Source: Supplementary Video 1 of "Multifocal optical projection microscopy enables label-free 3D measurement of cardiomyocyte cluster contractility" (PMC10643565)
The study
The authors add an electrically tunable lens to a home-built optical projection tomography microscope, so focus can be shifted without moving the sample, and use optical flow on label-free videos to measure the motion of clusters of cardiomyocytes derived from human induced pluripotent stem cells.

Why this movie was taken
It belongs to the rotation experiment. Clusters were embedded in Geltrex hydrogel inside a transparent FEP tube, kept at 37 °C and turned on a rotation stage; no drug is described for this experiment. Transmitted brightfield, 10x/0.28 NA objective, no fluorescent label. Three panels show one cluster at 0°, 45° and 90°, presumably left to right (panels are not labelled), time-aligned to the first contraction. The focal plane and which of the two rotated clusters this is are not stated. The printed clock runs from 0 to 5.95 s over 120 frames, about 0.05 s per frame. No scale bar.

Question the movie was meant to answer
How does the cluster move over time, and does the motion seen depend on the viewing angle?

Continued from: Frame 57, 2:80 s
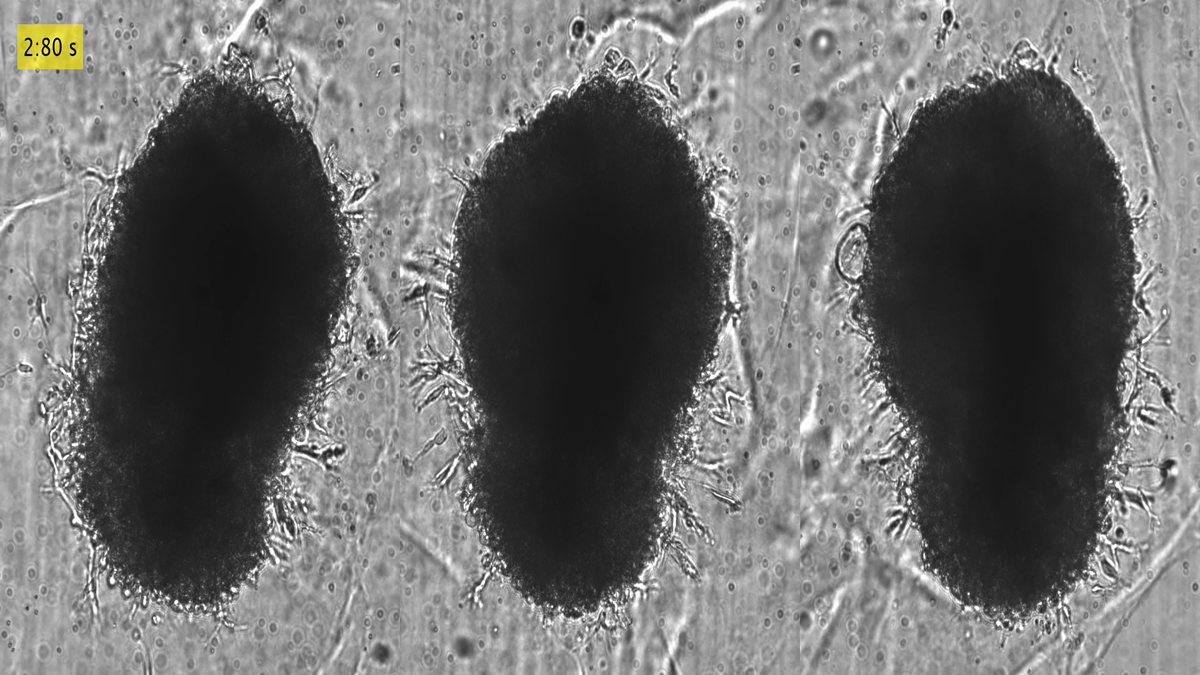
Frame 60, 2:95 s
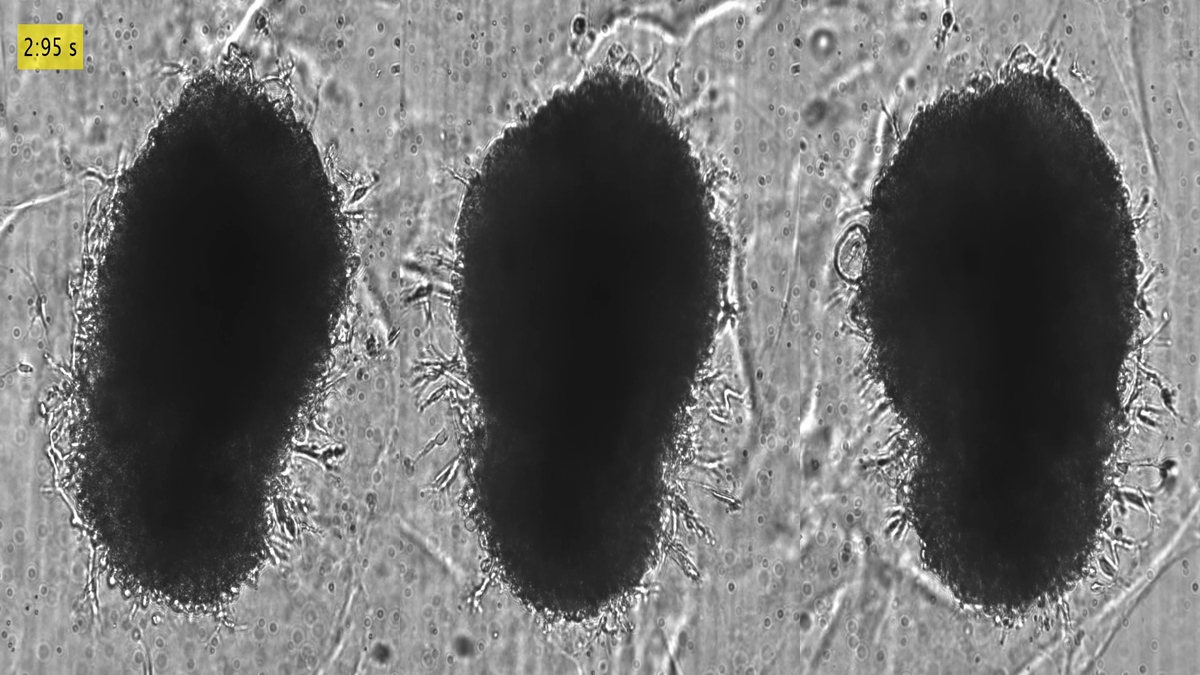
The cluster makes the same stroke in the presumed 45° view that 90° began three to four frames earlier. At 45° it stays at rest through 2.85 s. At 2.90 s granules at both poles streak along the long axis and the flanks of the broad lobe draw inward. By 2.95 s the cluster is longer and narrower, about three quarters of the way to full extension. Because both ends push outward while the broad lobe's sides close in, girth-wise shortening of coupled cells, probably triggered by a fresh calcium release, fits better than a pull at one tip.

At 90° the broad-lobe pole has already moved back inward by nearly two thirds at 2.95 s, streaked again as the tissue probably recoils while calcium falls.

The 45° lag, now about 0.19 s, is longer than the 0.13 s of the previous beat, as expected if separate recordings with slightly different beat intervals drift apart. At 0° the tissue is still at rest. Processes near the poles move with the rim.

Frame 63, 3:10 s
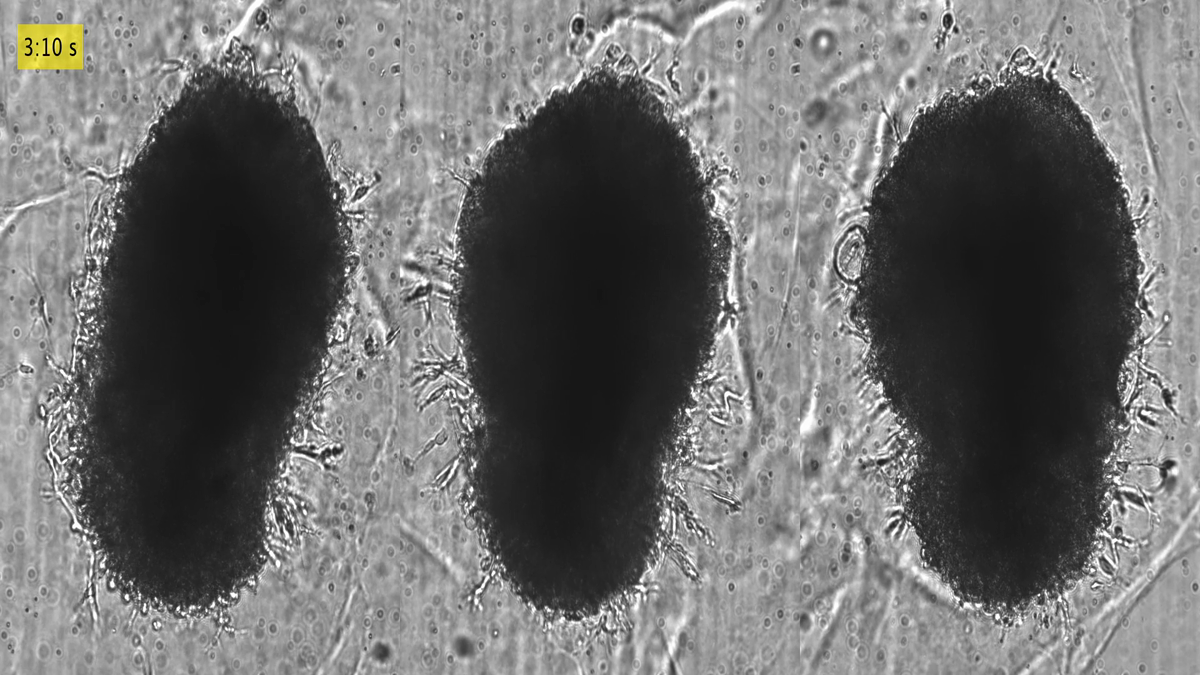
The cluster now makes its fourth stroke in the presumed 0° view, the last of the three to reach this beat. There, the rim stays at rest through 2.95 s, with only a trace of motion at 3.00 s. At 3.05 s granules at the broad-lobe pole streak along the long axis, and by 3.10 s the poles are almost fully extended, the flanks have drawn in and the granules are sharpening, so the fast stroke is slowing. Calcium-driven shortening around the girth is probably squeezing the tissue longer, as in the other views.

In the 45° view the tissue was longest at 3.00–3.05 s and has already given back about a third of its extension; at 90° it has settled to the wide form.

Half-way points of the stroke near 2.75, 2.93 and 3.10 s give mean intervals of about 0.86, 0.92 and 0.96 s at 90°, 45° and 0°. Such pacemaker differences between recordings explain the growing lag. Processes close to the poles are carried with the rim, and the gel farther out moves little.

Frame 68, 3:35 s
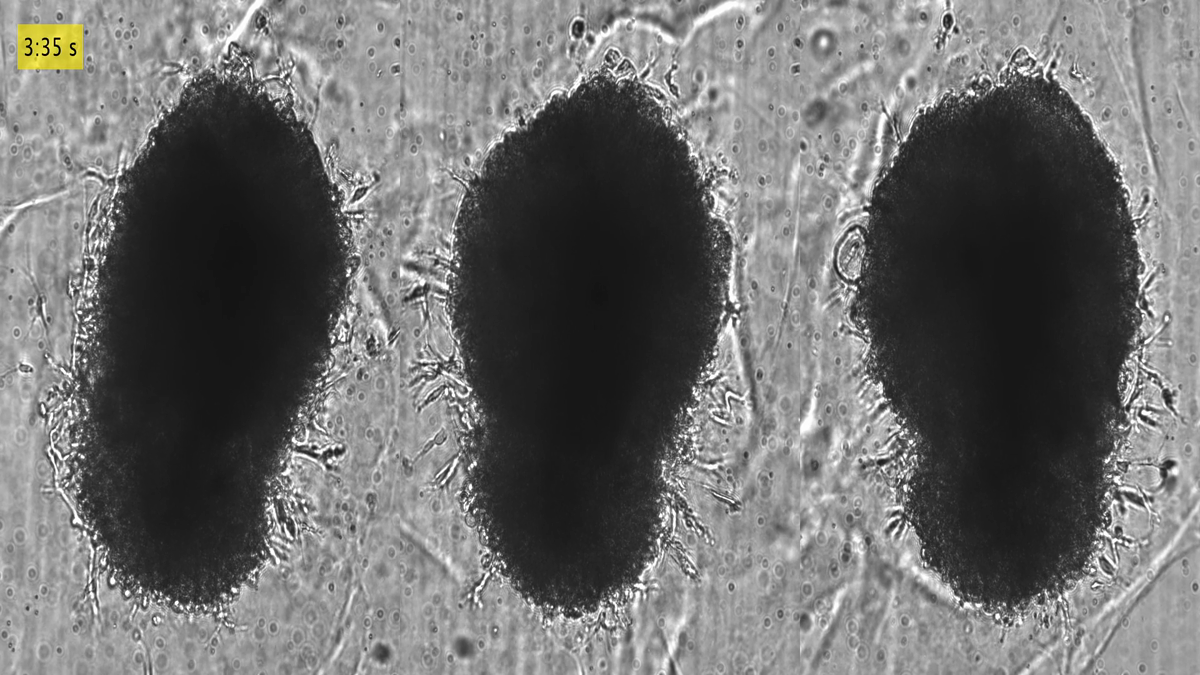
The cluster is relaxing in the view that reached this beat last. In the presumed 0° view, the broad lobe's pole stays extended through about 3.15 s. It then draws inward, with granules near the tip streaked most clearly around 3.25 s and mostly sharp again by 3.35 s, while the flanks ease outward. Stroke and return together take roughly 0.3 s. As cytosolic calcium falls, cross-bridges are probably detaching, letting strained tissue and gel restore the wide form.

At 45° the tissue makes the same return slightly earlier and settles. At 90° it rests throughout, which fits diastole between beats.

All three views have now shown the same stroke and return, which strengthens the timing explanation. At its peak near 3.15 s the cluster was about 2.5% longer and the broad lobe about 2% narrower at 0°, so neither the lengthwise nor the sideways motion is hidden from that angle. Processes beside the poles return with the rim, and the gel farther out moves little.

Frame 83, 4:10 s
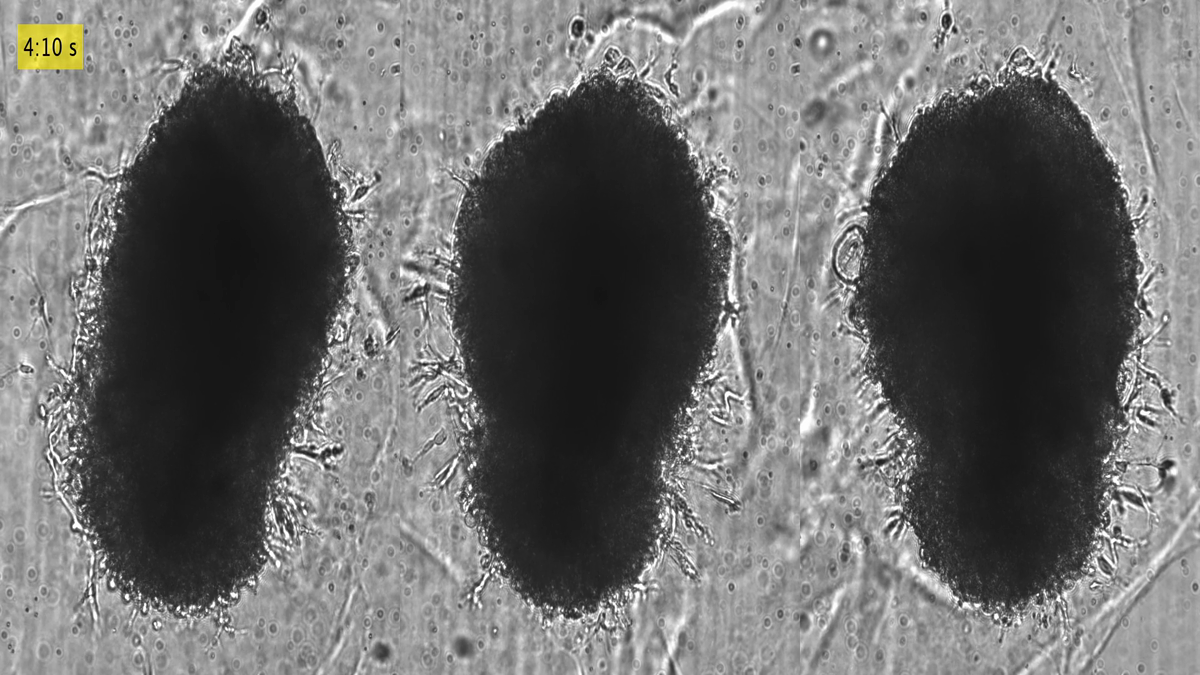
The cluster fires its fifth beat, seen at different clock times in the three views. In the presumed 90° view it holds the wide form through 3.50 s, granules at the broad-lobe pole streak at 3.60 s, the tissue is longest at about 3.70 s, and by 3.85 s it is nearly back in the wide form, where it rests. The onset again comes about 0.86 s after the previous one, so the intrinsic pacemaker is very regular.

At 45° the same beat starts at about 3.80 s. The poles push outward and the broad lobe narrows, the turnaround falls near 3.90–3.95 s, and by 4.10 s recoil is almost complete, roughly 0.92 s after the matching phase of its last beat.

At 0° the stroke begins at 4.00 s, and by 4.10 s the poles are almost fully extended with the flanks drawn in. That is nearly 1 s after the last stroke there, so its lag behind 90° is about 0.45–0.5 s, as separate recordings with different beat intervals predict. Calcium-driven girth shortening is probably squeezing the tissue longer in each case. Processes near the poles move with the rim.

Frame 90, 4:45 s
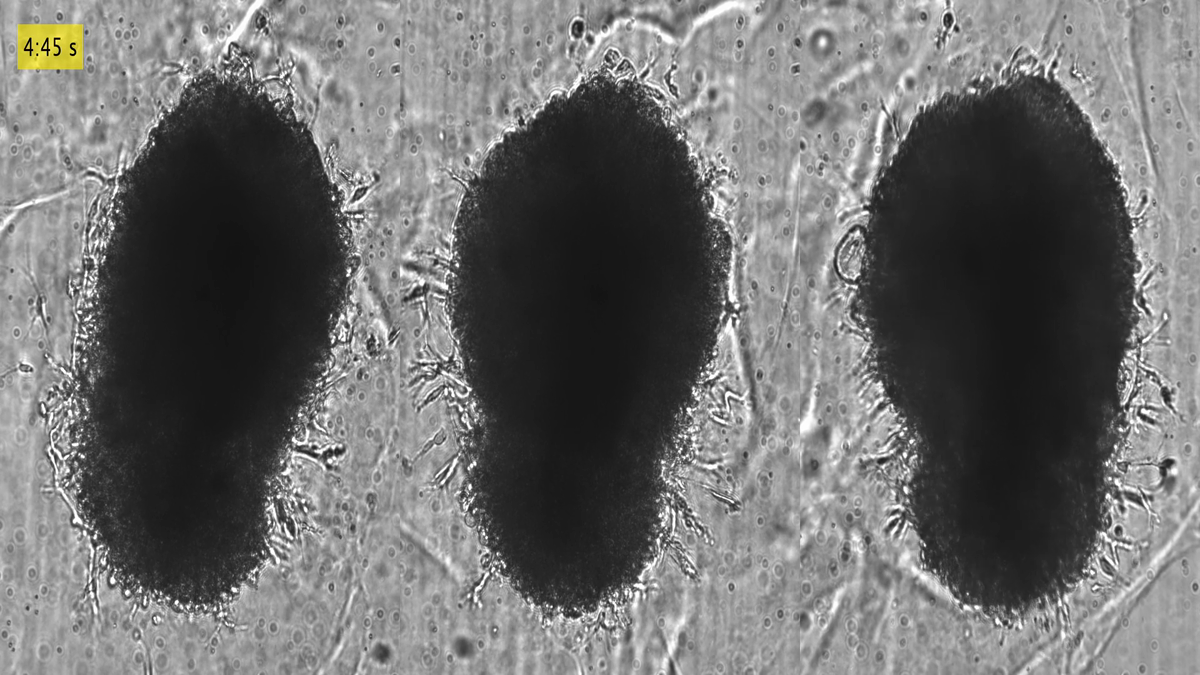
The cluster is relaxing in the presumed 0° view while its next beat begins in the 90° view. At 0° the broad lobe's pole is still extended at about 4.15 s. It draws inward mainly between 4.20 and 4.30 s, and the flanks ease outward. After that the rim barely moves, so the fast recoil again takes about 0.1 s, as expected if falling calcium releases cross-bridges and strained tissue and gel restore the wide form.

At 90° the cluster holds the wide form through 4.40 s. At 4.45 s granules at the broad-lobe pole streak along the long axis and the flanks start to draw in, marking the sixth stroke about 0.86 s after the last. The five intervals there agree to within about 0.01 s, a steadiness that fits a single dominant pacemaker site. The 90° and 0° views are now about half a cycle apart, so their shapes at this clock time cannot be compared for direction.

At 45° recoil ended by about 4.15 s and the tissue rests. Processes beside the poles follow the rim at 0°, with little motion farther out in the gel.

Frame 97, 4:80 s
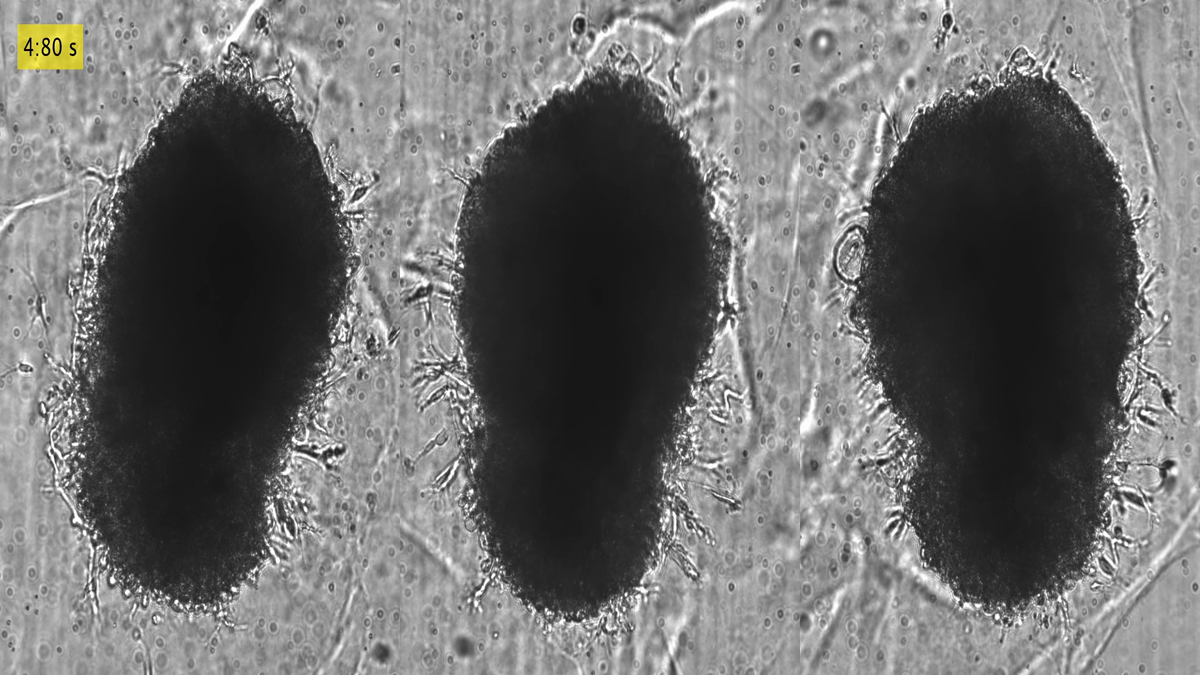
The cluster completes its sixth beat in the presumed 90° view and starts the same beat later at 45°. At 90° the broad-lobe pole keeps pushing outward until about 4.50–4.55 s, where granules sharpen at the turnaround. It then draws back quickly, and by 4.75 s the rim is sharp and the flanks have returned outward. Stroke and recoil again fit within about 0.3 s; probably SERCA and the sodium–calcium exchanger have lowered calcium enough for cross-bridges to let go.

At 45° the tissue stays in its wide form through 4.70 s. At 4.75 s granules at both poles streak along the long axis, and by 4.80 s the poles have pushed well outward and the broad lobe has narrowed, as expected if coupled cells around the girth are shortening. This comes about 0.92 s after the previous stroke in that view, the same interval as before and slower than at 90°.

At 0° the cluster rests, consistent with diastole. At 45° the processes near the poles are carried outward with the rim.

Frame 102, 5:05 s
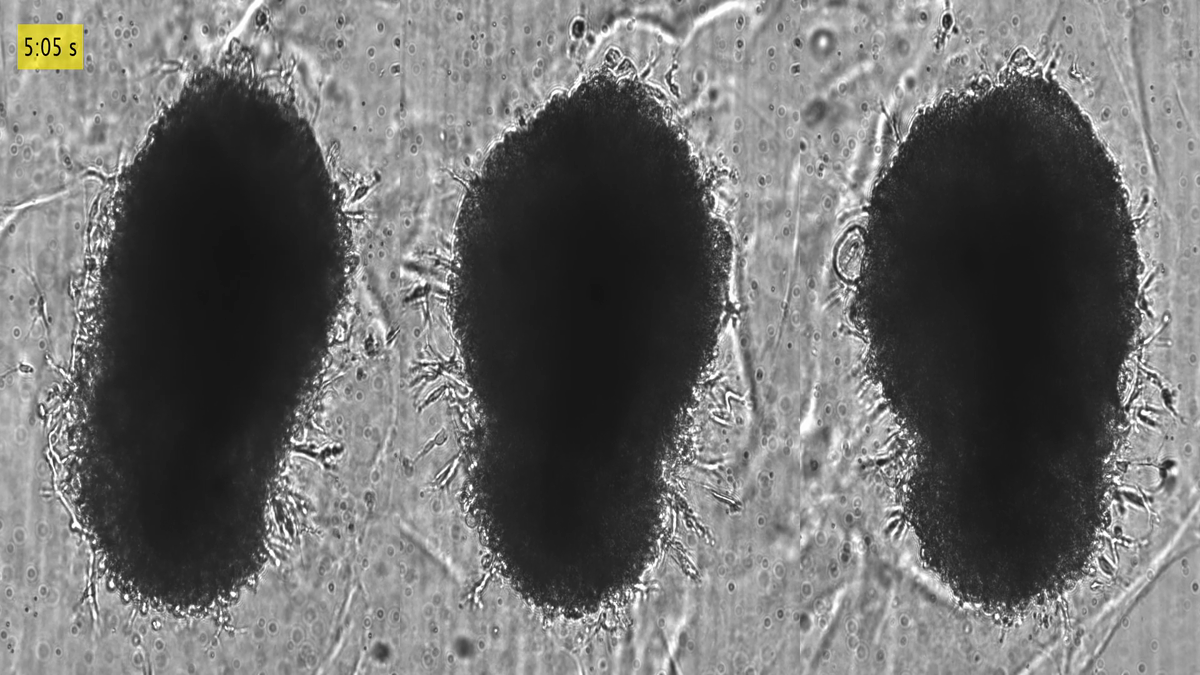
The cluster finishes its beat in the presumed 45° view and fires the matching beat at 0°. At 45° the tip granules sharpen around 4.85–4.90 s, marking the turnaround. The broad-lobe pole then draws inward, and by 5.05 s its granules are sharp and the broad lobe's flanks sit farther out, so stroke and recoil again fit within about 0.3 s. Calcium has probably fallen enough for cross-bridges to detach and strained tissue to restore the wide form.

At 0° the tissue rests until about 4.95 s. By 5.05 s cells at the broad-lobe pole have pushed outward and are streaked along the long axis while the flanks draw in, so calcium-driven shortening is probably still under way. This onset, about 1 s after the last, fits the roughly 0.97 s mean interval in that view. The sixth beat thus begins near 4.45, 4.75 and 5.00 s at 90°, 45° and 0°, keeping the same order and widening the offset.

At 90° the tissue rests, as expected in diastole. Processes near the moving poles shift with the rim, and the gel farther out stays nearly still.

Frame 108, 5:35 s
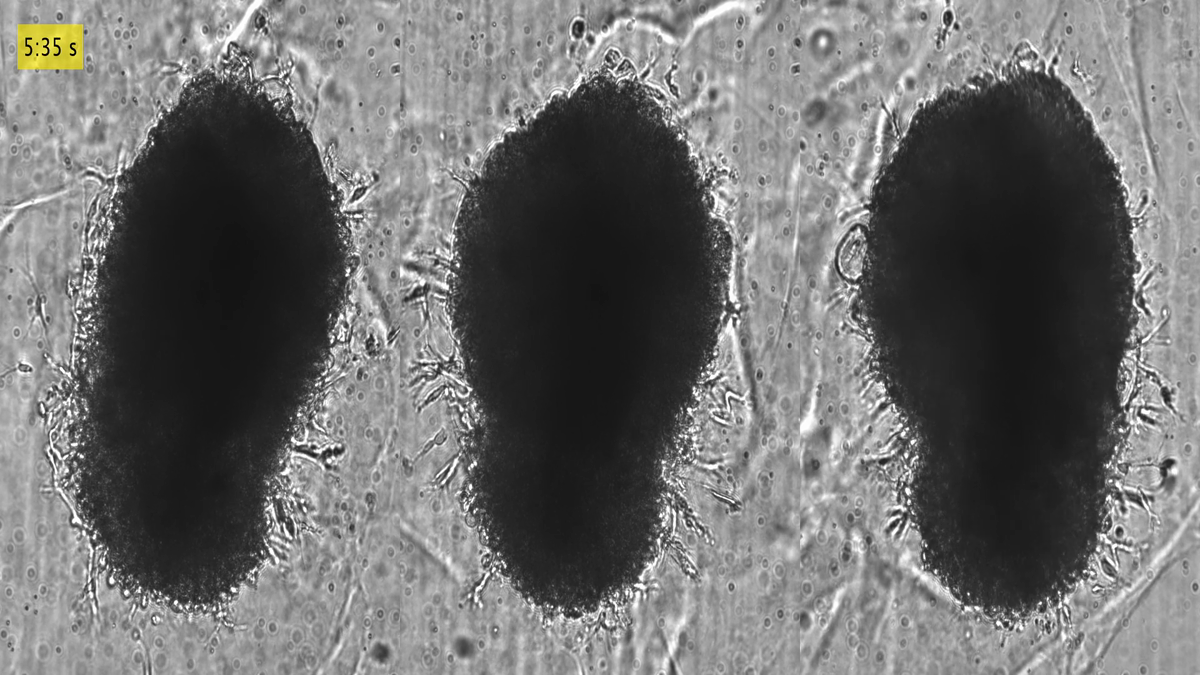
The cluster starts another beat in the presumed 90° view while the previous one ends at 0°. At 90° the tissue rests through 5.25 s. At 5.30 s granules at the broad-lobe pole streak along the long axis. By 5.35 s they are still streaked, but the poles have already covered more than four fifths of their outward travel and the broad lobe has narrowed, so the stroke is past its fastest phase. The narrower lobe swings slightly to one side as it slides toward its pole. Calcium-driven girth shortening is the probable cause.

This onset comes about 0.86 s after the last. The seven onsets at 90°, counting the first near 0.15 s, give a mean interval of about 0.86 s, or 70 beats per minute. With no drug described, that steadiness fits an intrinsic pacemaker.

At 0° the tissue was longest at about 5.10 s; its pole has since drawn back, the flanks have eased outward and the granules are sharp, so recoil is largely complete. At 45° the tissue rests, as expected in diastole. The gel again deforms mainly beside the cluster, carrying the nearest processes with it.

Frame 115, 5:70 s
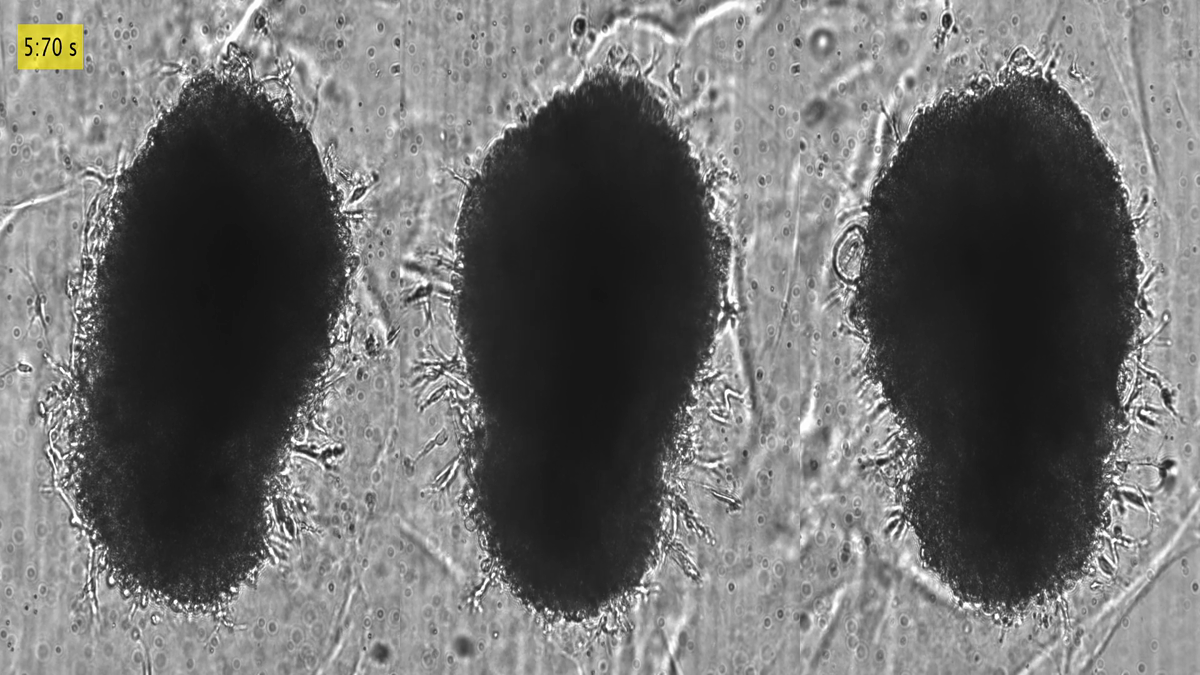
The cluster completes its seventh beat in the presumed 90° view and begins the matching one at 45°. At 90° the broad-lobe pole reaches full extension around 5.40–5.45 s, where its granules sharpen. They streak again near 5.50 s as the pole draws back, and by 5.60 s the flanks have eased outward and the rim is nearly still. Relaxation is probably driven as before, by falling calcium and elastic recoil, and stroke plus return again take about 0.3 s.

At 45° the tissue rests until about 5.60 s. The rim then blurs, and by 5.70 s the poles have pushed outward and the broad lobe is narrower, consistent with coupled girth-wise shortening there. The narrower lobe does not narrow in this view; it slides toward its pole. Seven onsets give a mean interval of about 0.92 s. The lag behind 90° has grown by about 0.06 s with every beat to nearly 0.4 s, as expected for two recordings that each hold a steady rate.

At 0° the cluster remains in probable diastole. Processes near the moving poles shift with the rim.

